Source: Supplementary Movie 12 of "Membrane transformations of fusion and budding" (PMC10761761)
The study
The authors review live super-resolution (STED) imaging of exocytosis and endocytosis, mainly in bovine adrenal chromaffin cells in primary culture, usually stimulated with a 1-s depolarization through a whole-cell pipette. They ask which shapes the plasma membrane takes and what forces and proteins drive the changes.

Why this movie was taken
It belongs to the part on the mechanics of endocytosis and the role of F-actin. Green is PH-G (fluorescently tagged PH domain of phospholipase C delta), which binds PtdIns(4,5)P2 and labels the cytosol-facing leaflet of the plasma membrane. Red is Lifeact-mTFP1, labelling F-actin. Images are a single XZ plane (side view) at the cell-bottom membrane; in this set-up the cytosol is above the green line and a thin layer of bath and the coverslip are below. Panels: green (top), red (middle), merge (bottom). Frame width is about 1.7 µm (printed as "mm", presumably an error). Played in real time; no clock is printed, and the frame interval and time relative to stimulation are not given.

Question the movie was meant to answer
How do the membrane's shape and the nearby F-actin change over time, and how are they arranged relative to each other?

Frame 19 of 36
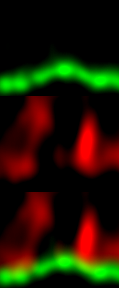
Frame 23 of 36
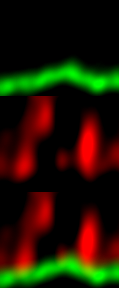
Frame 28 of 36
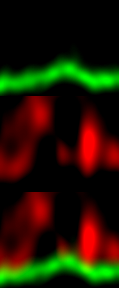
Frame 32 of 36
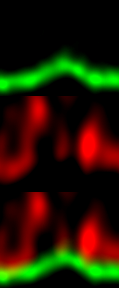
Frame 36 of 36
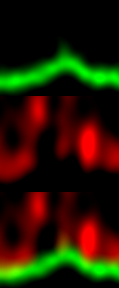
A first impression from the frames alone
Crest patch and a deeper F-actin front meet from opposite ends to form a column as the arch makes its main rise. Seen: at 30-32 faint F-actin appears at the deep end of the pocket as a wedge pointing toward the membrane, while the crest patch lengthens upward. The two join at about 33 and stay joined to 36. The arch makes its largest rise over about 30-34, its apex staying under the column. Known: earlier work on these cells implicates F-actin in pulling Λ profiles. Inference: a weak, pre-positioned patch may become an effective puller only when filaments growing from, or captured by, the deeper cortex give it an anchor. This would explain why patch brightness alone followed height poorly earlier. The rise begins slightly before the link looks complete, and filaments may simply have entered the plane.

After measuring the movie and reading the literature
Actin column fills in after membrane starts rising
In one event, actin signal above a small inward dent of the cell membrane fills a gap from both ends to make a column, but the membrane began to rise about three to four frames before the gap visibly started to fill, so the visible joining is unlikely to be what starts the pull.

Said first: this is one event (1 of 1 Lifeact movies), in one optical plane, and the tests the claim needs most (more events, 3D stacks, raw images, inhibitors) could not be run.

The movie shows a shallow inward arch of plasma membrane in a chromaffin cell, thick F-actin bundles on either side, and a small actin patch on the crest. The first reader proposed that deeper F-actin comes down to meet the patch and anchors it, making it pull.

What is seen: the actin-poor pocket fills from both ends, the middle last, at every threshold from 10 to 40 grey levels. The column is a distinct peak over the apex. But when it 'joins' depends on level: frame 33-34 at moderate levels, already frame 30 at the lowest. A stationary column, dimmer in the middle and brightening all at once, explains 93-96% of the variance, so moving fronts are not demonstrated.

Timing speaks against the link as the starter. The arch begins to rise at frame 26-27 by every definition tried, with or without baseline correction; deep actin begins at 29 and mid-gap signal at 30.5. By frame 32, 75-81% of the rise is done. The patch itself moves inward and lengthens from about frame 26. It is also not isolated beforehand: it is joined to the right bundle in all 21 frames 16-36 at >20 levels, though blur may contribute.

Some results favour the reader. The late rise is the main true inward movement: 8.0 px raw, against 0.8 px early, when the shoulders mostly moved outward. The faintest link appears near the membrane's half-rise. Images are deconvolved and 41% of red pixels are near zero, so an earlier link could be hidden. The right shoulder and bundle move too, so part of the change is regional.

The mechanism is untested here and largely in print. The Perspective suggests a tip filament pulled by an actin-myosin bundle anchored in the cytoplasmic network, and the original study (PMC9237132) reports tip-attached filaments in 16 events rising in parallel with height and favours that model. Left over is the two-ended filling and the order of onsets in this one event. My reading, inferred and at about 0.45, is that the visible column accompanies or follows the rise. Measuring the lag between gap filling and height in raw data across the original events would decide.

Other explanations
1. An oblique or bent filament enters the fixed XZ plane, or a stationary column dim in the middle brightens through a floor (together about 0.4). For: simultaneous brightening fits with R2 0.93-0.96; 41% of red pixels near zero, Huygens deconvolution; patch drifts laterally x 57 to 63; similar top-edge wedges in 52 of 65 dynamin-channel frames of Movie 13, though some are real signal along the Ω walls. Against: the no-offset fit leaves residuals of about 8.7 grey levels and half-times still form a V, but an offset would preserve a V. Needs XYZ stacks and raw data.
2. First reader: the link to deep cortex anchors the patch and makes it pull (about 0.1). For: late rise is the largest true inward movement; lowest-level link appears at frame 30; anchoring is physically reasonable. Against: rise starts at 26-27; 72-81% (raw 65-75%) of it is done by frames 31-32; the patch was already laterally joined to the right bundle from frame 16, so lack of an anchor is not shown. Patch intensity does correlate with height in frames 1-28 (r 0.60; frame-to-frame changes over all frames r 0.04).
3. Regional retraction of cortex and membrane lifts crest and patch together, column incidental (about 0.05). For: right bundle lower edge 82 to 73 px. Against: left bundle edge does not move and the crest rises relative to both shoulders.

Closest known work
PMC9237132 (Shin 2022, opened at passages; its figures and supplements could not be viewed): stated source of Movie 12. Same: Lifeact filaments with one end at the growing Λ tip (n=16), F-actin top and Λ height rising in parallel, stress-fibre-like bundle from tip to cytoplasmic actin favoured. Differs: describes the free end moving towards the cytosol; no deep signal descending, no lag of gap filling behind height in the passages read. What is left as new: only the two-ended filling and the order of onsets, in 1 event; Fig. 1f-h there could already show this event.
Abstracts only: PMC9576739 (clathrin pits, argues against apical pulling), PMC5013665 (chromaffin actin and tension in vesicle merging), PMC10399049 (actin cables insert on gap-junction plaque edges), PMC11166961 (clathrin and pore closure, same cells).

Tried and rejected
Tests that could not be run: many events with Lifeact, XYZ stacks, raw data, inhibitors; frame interval (no AVI header; Methods give 26-200 ms per image in general). Tests that came out against my first reading: level dependence of linkage (frame 30 at lowest level, 33-34 at higher ones), simultaneous-brightening fit, and the raw crest, which showed the early 'rise' is mostly baseline change; I dropped the argument that an equal earlier rise had no link. Tests that held: separate peak, not a bundle shoulder; onset of rise robust to height definition, dropped frames and baseline. PH-G spike signal is high at 27-32 and 36 but also at 3 and 9: uninformative.

